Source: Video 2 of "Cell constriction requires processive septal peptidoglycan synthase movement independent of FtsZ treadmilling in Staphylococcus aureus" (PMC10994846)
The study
The authors film division proteins in live S. aureus, a round bacterium, and ask how treadmilling of the tubulin homologue FtsZ and septal peptidoglycan synthesis each relate to closure of the division septum.

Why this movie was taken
It compares cells with wild-type FtsZ and cells whose native ftsZ carries the GTPase point mutation T111A (the same change in Bacillus subtilis FtsZ lowers GTPase activity about tenfold). Four panels, left to right: COL, COL FtsZ(T111A), JE2, JE2 FtsZ(T111A); COL and JE2 are methicillin-resistant strains. All make EzrA–sGFP (shown in grey), a fusion of a direct FtsZ partner that labels the division site. Division planes lie at random angles to the image. Structured illumination microscopy on agarose at 30 °C, one image every 3 min; the printed clocks run 0–90 min for COL panels and 0–60 min for JE2 panels, so the JE2 panels may stop or hold before the movie ends. Scale bar 2 µm.

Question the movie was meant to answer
How do EzrA–sGFP rings change over time, and does their constriction differ between FtsZ(T111A) mutants and their parental strains?

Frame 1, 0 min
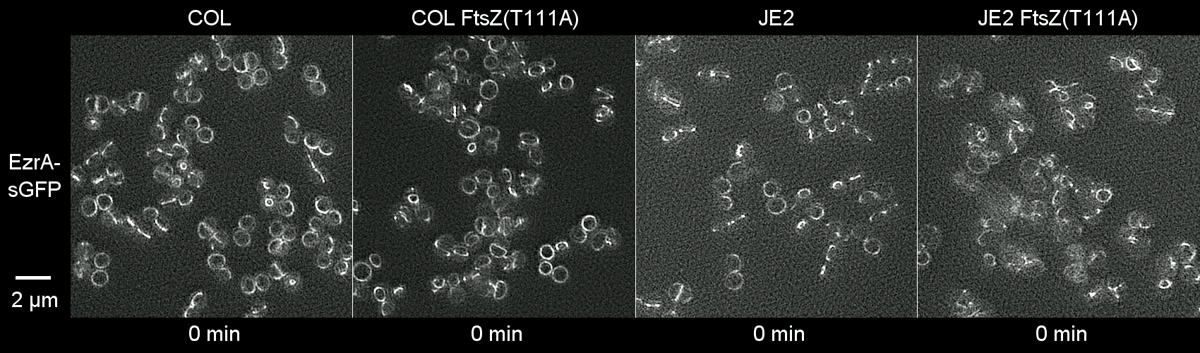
Each S. aureus cell divides by building a cross-wall inward from a ring at its middle. FtsZ polymerises there, and its GTPase activity drives treadmilling, in which filaments gain subunits at one end and lose them at the other. EzrA, a membrane protein that binds FtsZ, connects this ring to the division machinery, while synthases add septal peptidoglycan behind the advancing edge. EzrA–sGFP therefore reports where the machinery sits and how far it has closed. The T111A mutation probably slows GTP turnover, as it does in B. subtilis, so the movie tests whether constriction needs normal FtsZ dynamics.

The populations are unsynchronised. In COL and JE2, many cells hold EzrA in one tidy band, seen as a circle where the division plane faces us and as a bar or paired spots where it is edge-on; wide rings are probably early and small ones late in closure. Others show a circle crossed by a bar, which no single ring would give; these are probably unseparated daughters whose outlines already carry EzrA. COL FtsZ(T111A) cells still form closed rings, though their sizes look more varied. JE2 FtsZ(T111A) cells look the most disturbed: beside one complete ring, many carry open arcs, kinked or forked bands and diffuse EzrA, suggesting poorly organised division sites, although tilt and defocus could contribute. A single frame cannot give constriction rates.

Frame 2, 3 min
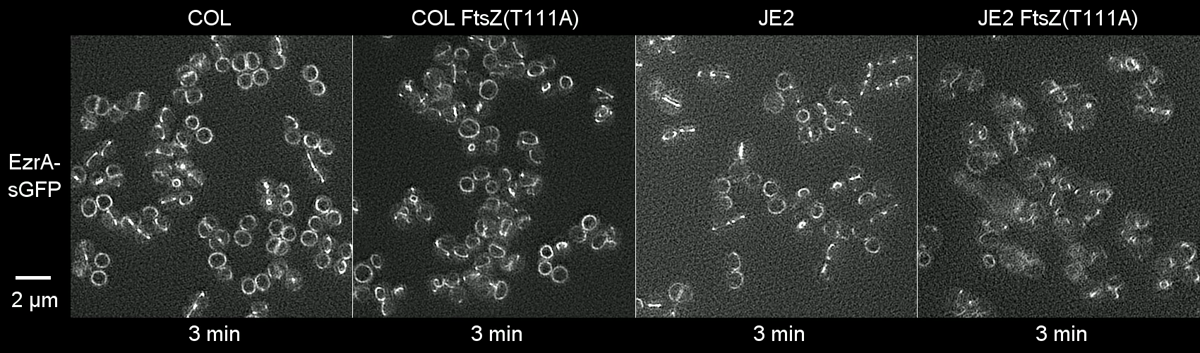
Septal closure goes on in at least one JE2 FtsZ(T111A) cell: a small, slightly elongated EzrA ring has shrunk to a compact ring roughly half as wide, in the same place. A tiny COL FtsZ(T111A) ring also shrinks in place. Both sites were probably already near the end of closure, with synthases still adding peptidoglycan at the inner edge, so a FtsZ GTPase defect does not by itself prevent this late step. Tilt could exaggerate the change, and single rings give no strain-wide rate.

The wide complete ring in the JE2 mutant has scarcely narrowed. Its EzrA is fainter and less even, but that whole field, background included, dims by about a fifth in this image, so a change in focus or illumination explains this better than filaments redistributing along the ring. Nearby kinked bands and arcs keep their positions, which favours real misassembled division sites; their shifting bright patches could come from the same focus change. In COL and JE2, wide rings keep nearly the same size, so three minutes is short compared with closure.

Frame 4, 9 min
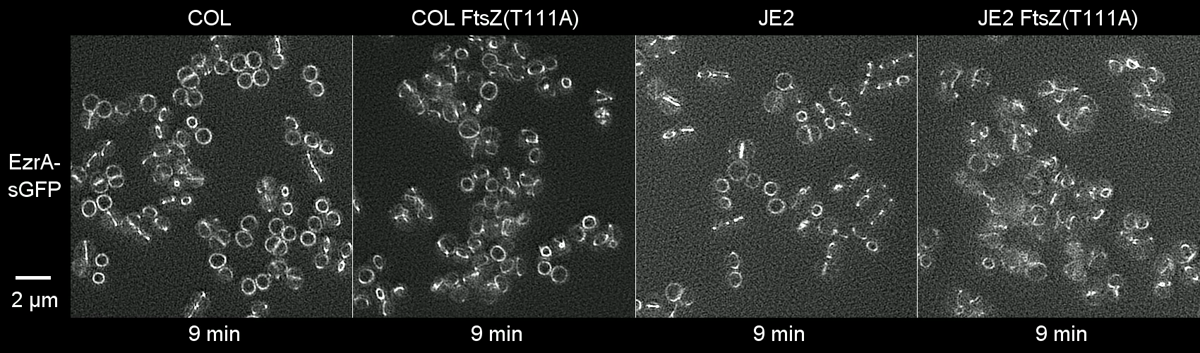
Septa are closing in all four populations, and some machinery disassembles as closure ends. In COL FtsZ(T111A), two fairly small EzrA rings tighten steadily in place, and a tiny one shrinks to a spot and vanishes, much as in COL, where one small ring contracts to a point and others narrow. Several JE2 rings narrow as well, including wide ones that lose about a quarter of their width in 6 min. Steady narrowing in fixed positions argues for inward peptidoglycan synthesis over tilt. Most wide COL and COL FtsZ(T111A) rings barely change.

One COL cell crossed by a bar becomes two touching round rings by 9 min, as expected if two daughters had each assembled a ring against their shared septum and then separated. A barred JE2 cell starts to loosen in the same way.

In JE2 FtsZ(T111A), the compact ring noted earlier is gone, consistent with completed closure and EzrA release. Curved EzrA bands are clearer around that site, perhaps daughters' new division machinery, but the whole field has regained brightness. A neighbouring ring has become clearly smaller, while arcs elsewhere persist. Mutant FtsZ thus supports constriction once a ring forms; relative rates need more time.

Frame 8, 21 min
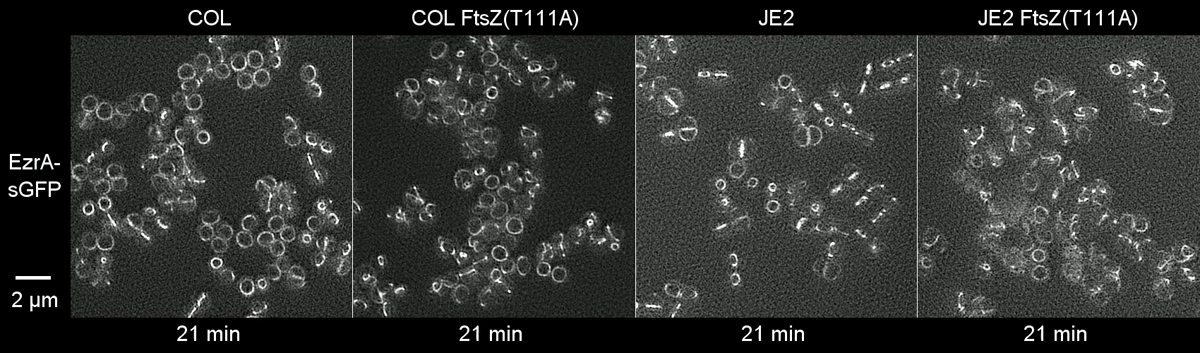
Septa in the JE2 FtsZ(T111A) cells keep closing from fixed sites. One small EzrA ring narrows steadily to a spot over about 12 min, while another shrinks more slowly, so closure varies between cells even within this strain. The mutant is also building or remodelling sites: a faint, irregular ring becomes rounder, and another emerges as a sharp, complete circle, although focus may contribute.

In one large cell or unseparated pair, EzrA arcs hold their arrangement until 15 min. By 18 min they are replaced by a tilted ring, a kinked band and a faint circle. Such an abrupt change suggests daughters splitting and turning, as S. aureus is known to separate within milliseconds (PMC4999543). In COL, two neighbouring barred cells likewise become four round rings by 21 min. Arcs in such mutant pairs may therefore be tilted sites in daughters, but kinked bands elsewhere persist.

Medium rings lose about half their width in these 12 min in all four populations, including several in COL FtsZ(T111A), and a few COL FtsZ(T111A) rings that start wide narrow too. In one COL FtsZ(T111A) cell a larger, fainter ring appears around a small ring that is still closing, perhaps a daughter's next site assembling early. Constriction continues in every strain, with no clear mutant slowdown by eye.

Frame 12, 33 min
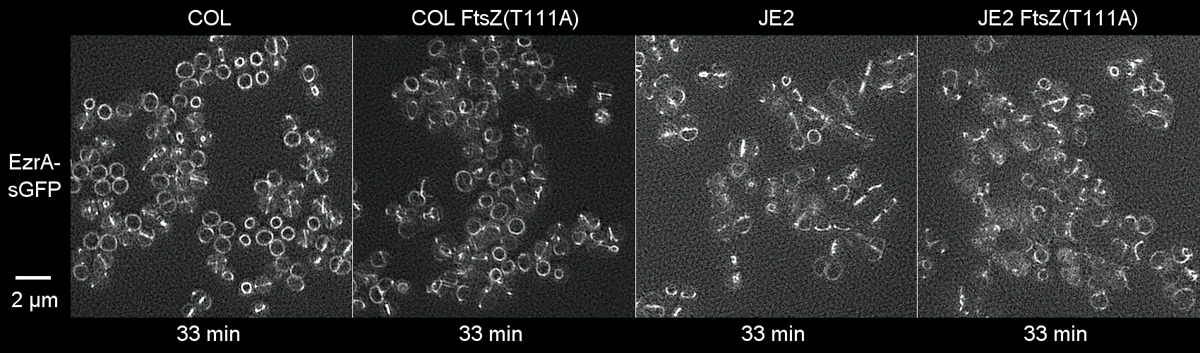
Septa keep closing on individual schedules. In JE2, several small EzrA rings at the centre of the group disappear by 33 min, leaving faint, diffuse EzrA, as expected if closure ends and the machinery disperses; at one site already closed by 21 min, new EzrA lines and arcs follow within about 6–9 min, probably daughters' next sites. Groups of COL rings become narrower and brighter, concentrating EzrA on a shorter circumference, and several small COL FtsZ(T111A) rings shrink to spots and are lost.

In JE2 FtsZ(T111A), of two adjacent rings, one narrows by about a third over 12 min, while its neighbour barely changes. In another touching pair, one ring turns into an arc while its partner rounds up and widens from about 0.6 to 0.7 µm. A built septum should not reopen, so this is best read as two daughters separating and turning, with a not yet constricting ring coming to face us.

Mutant sites also reorganise: a faint arc becomes a rounder ring, and a forked band resolves into one smooth arc, so some irregular sites are not permanently trapped. Other patchy bands persist. Slower mutant closure is still not evident by eye.

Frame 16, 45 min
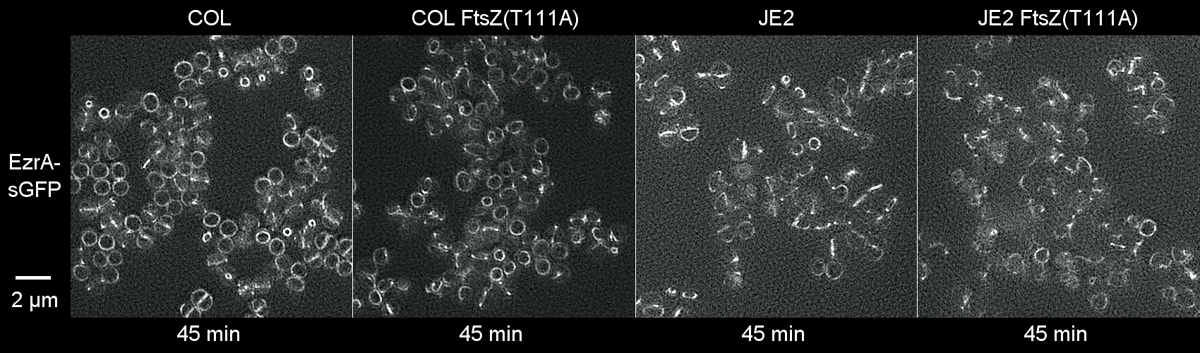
Septa are closing and being replaced. In COL, the cluster of small, bright EzrA rings contracts further, and some become points or disappear. Nearby COL cells whose compact sites had just dispersed gain fresh EzrA by 39–45 min: a long bar across the middle and faint curved outlines on either side. These are probably the two daughters already building their next rings against the shared septum. In JE2, a medium ring tightens steadily, as expected if synthases are extending the septum inward. Several COL FtsZ(T111A) rings also narrow, so closure continues in that mutant.

In JE2 FtsZ(T111A), assembly stands out more than closure. The ring that had widened becomes brighter and more even at a nearly constant 0.7 µm, probably recruiting EzrA before appreciable constriction, although focus may help. Another complete ring keeps its size for 12 min. A bent patch becomes a hooked arc within 3 min and then holds its shape; that abrupt step fits daughter separation or turning better than gradual filament growth. Other arcs break into patches, and a small ring becomes a wider open arc, suggesting reorganisation or changing tilt rather than septal reopening. General dimming may reflect bleaching, so loss of signal alone does not establish closure.

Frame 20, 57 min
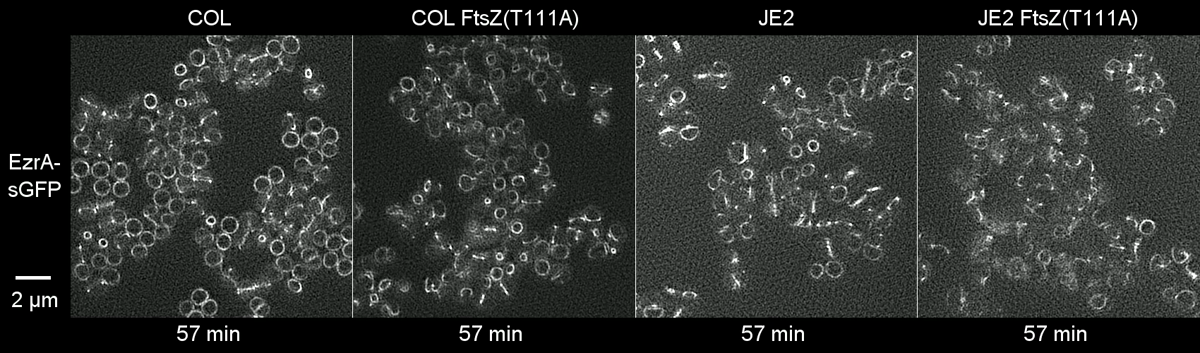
COL cells complete septa and enter the next division cycle. Two medium EzrA rings shrink steadily to roughly half their width in 12 min, while several tiny rings become spots or vanish by 51-54 min, as expected when septa close and the machinery disperses. Nearby wide rings scarcely narrow, so cells appear to wait, or constrict slowly, before sustained closure.

Next to these, the two cells crossed by bright bars with fainter curved outlines become four separate round rings between 48 and 51 min, about 15 min after EzrA left their closed septa. Another barred cell splits into two rings by 54 min. Gradual constriction cannot explain this. The bar and outlines are best read as two D-shaped rings, one per daughter, flattened against the shared septum until rapid separation let both round up. The delay fits the known phase in which cells with a complete septum elongate before splitting (PMC4557339).

COL FtsZ(T111A) rings also narrow, the medium ones typically by about a third, so closure continues in that mutant. JE2 bands sharpen, partly through focus. JE2 FtsZ(T111A) retains mostly patches and arcs, with one complete ring nearly unchanged.

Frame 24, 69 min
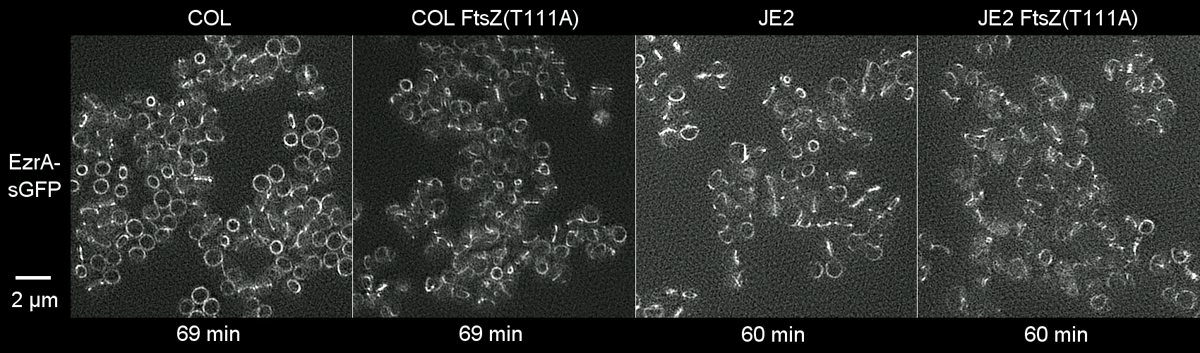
COL septa are passing from the waiting state into sustained closure. Several EzrA rings that began near full width, about 0.65–0.7 µm, narrow by a fifth to nearly a half over 12 min, some brightening as EzrA is packed onto a shorter circumference, while many equally wide neighbours hold their size. The start of constriction is therefore timed cell by cell, probably set by the arrival of active peptidoglycan synthases at an assembled site; that trigger is not visible here.

Rings already partway in keep shrinking smoothly. At the end, disassembly is quick: one tiny ring falls to a faint spot within 3 min and then disappears, and another, after contracting until 63 min, is replaced by scattered EzrA patches by 66 min, as expected when the machinery disperses for reuse by the daughters.

COL FtsZ(T111A) septa close alongside: most medium rings there lose about half their width in the same 12 min, and several compact rings disappear while neighbours stay visible, consistent with completed closure. Both JE2 recordings end at 60 min, so their stillness afterwards is not arrest.

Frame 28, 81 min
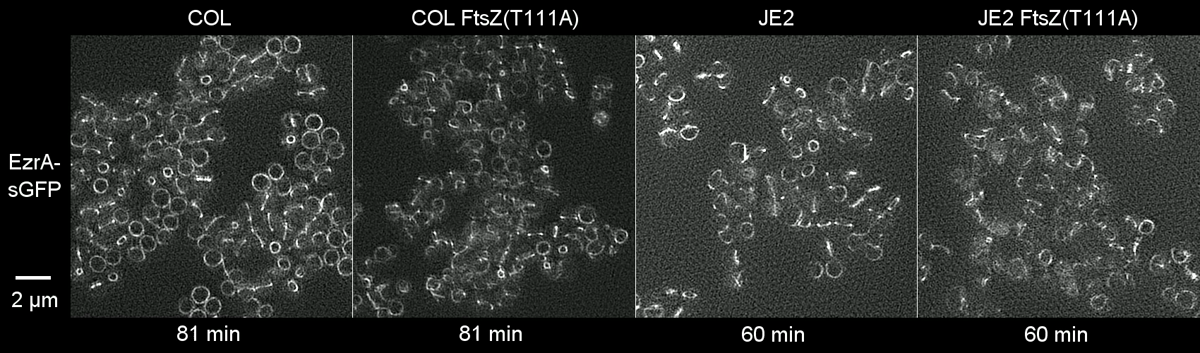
COL FtsZ(T111A) septa go on closing with mutant FtsZ, as they have since early in the movie. Several medium EzrA rings narrow step by step in place, two of them to about half their width in 12 min, the same change that most medium COL rings make over these minutes. One edge-on bar also shortens steadily to about half its length. Tilting alone would not readily produce this alongside the shrinking face-on rings, so the bar is best read as a division site constricting, presumably as synthases extend the septum inward.

Three tiny rings in the crowded middle of the mutant group are lost by about 75 min, and a fourth ring contracts to a dot and then disappears. Rings close by stay visible, so bleaching is unlikely to explain these losses, which strengthens the case for completed closure. Faint arcs and lines then appear in the same region, probably daughters' new sites.

One wide mutant ring keeps its size while another narrows slightly, so individual cells still differ in timing. Wide COL rings likewise mostly hold near 0.7 µm while smaller ones close.

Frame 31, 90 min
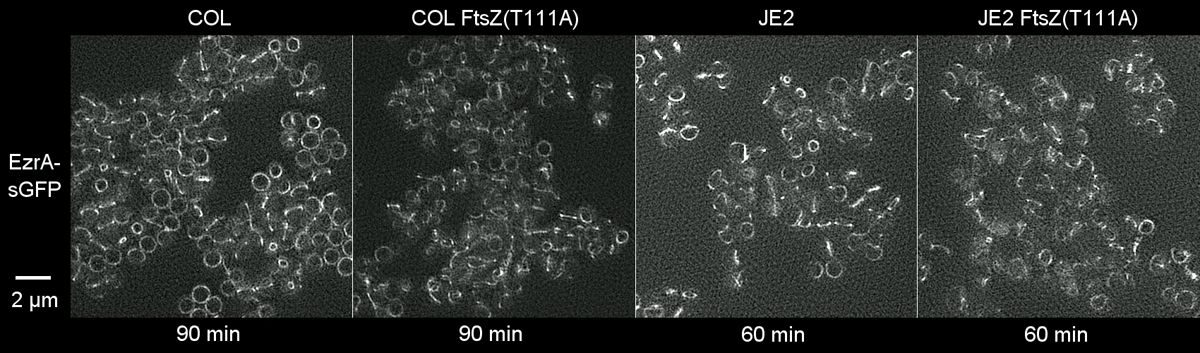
COL FtsZ(T111A) septa keep closing to the end of the recording. Medium EzrA rings narrow by about a quarter or more in 9 min without moving, others narrow less, while two wide, touching rings hold their size. Mutant cells therefore show the same pattern as COL, waiting at full width and then constricting steadily.

Closure also reaches its end in this mutant. One tiny ring shrinks to a dot by 84 min and is gone by 87 min, with a line of EzrA beside it already visible before it vanishes. Another tightens until 87 min and is replaced by a wider, patchy arc at 90 min. A built septum should not reopen, so EzrA is probably passing to the daughters' new sites as the old machinery disperses. Small COL rings likewise become spots or disappear.

Over the whole recording, rings that could be followed down to a spot lost diameter at a median of about 22 nm/min in COL and 21 in COL FtsZ(T111A), and about 17 in both JE2 and JE2 FtsZ(T111A), though only eight JE2 mutant rings qualified. Septa thus constrict with T111A FtsZ at close to the parental pace, which fits peptidoglycan synthesis, rather than FtsZ turnover, limiting closure once a ring is assembled; neither process is imaged here. The more lasting mutant defect seems to be ring organisation, clearest in JE2.

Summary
*S. aureus* divides by assembling FtsZ and its partners, including EzrA, into a ring at mid-cell, behind which synthases build a septum inward. EzrA–sGFP shows unsynchronised cells at every stage from the first frame. Rings narrow in place in all four populations by 9–21 min, and the smallest become spots and vanish, consistent with closure and release of the machinery. EzrA then reappears in the daughters as bars, arcs and outlines. In COL and JE2, cells crossed by a bar repeatedly become pairs of round rings (COL at about 9, 21, 51 and 54 min), best explained by separation of daughters that already carry their next rings. JE2 FtsZ(T111A) also builds and remodels irregular sites throughout. Some wide COL rings start narrowing by 69 min while equally wide neighbours wait. COL FtsZ(T111A) rings constrict and disappear from the first minutes through 90 min. COL grows increasingly crowded as cells pass through further divisions. JE2 recordings end at 60 min, so their later stillness is not biological.

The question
EzrA rings first hold near full width (about 0.7 µm in COL), then narrow, often becoming brighter, and finally disappear. FtsZ(T111A) cells do this too. Among rings followed until they closed, diameter fell at a median of about 22 nm/min in COL (50 rings) and 21 in COL FtsZ(T111A) (29 rings), and about 17 in both JE2 (14) and JE2 FtsZ(T111A) (8). No mutant slowdown is detectable. For COL a difference beyond roughly a fifth is unlikely; for JE2 the rings are too few to exclude a moderate one. Rings that never formed well or never closed are not in these rates. Constriction therefore does not appear to require normal FtsZ GTPase activity. This fits reports that in *S. aureus* inward septum synthesis is driven by peptidoglycan synthesis, with FtsZ dynamics needed only to start septation (PMC12272431) and constriction rate unaffected by treadmilling (PMC10994842). Neither synthesis nor treadmilling is shown here.

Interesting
1. Wide rings wait while neighbours of similar width start constricting (COL, 57–69 min). Arrival of active synthases could be the trigger. The pause is fairly certain; its cause is a guess. Imaging EzrA with a labelled septal synthase and a peptidoglycan probe would test whether recruitment precedes narrowing.

2. Daughters assemble their next rings before separating. In two COL cells, EzrA leaves the closed septum by about 36 min, a bar with curved outlines forms by 39–45 min, and four rings appear at 51 min; similar splits recur in COL and JE2. Confidence is fairly high, but that each bar is two abutting rings is inferred. Membrane or wall staining with faster three-dimensional imaging would test it.

3. The mutation seems to disorganise JE2 sites more than COL sites, leaving arcs and kinked bands from 0 to 60 min; another JE2 FtsZ(T111A) field, in the paper's Supplementary Video 1, looks similar. In *B. subtilis*, treadmilling condenses FtsZ into a dense ring (PMC8079713), so slow turnover could impair assembly; why JE2 suffers more is unknown. Confidence is moderate, since focus and tilt differ between panels. Scoring ring shape blind in three dimensions, measuring FtsZ and EzrA levels, and repairing the mutation would test this.

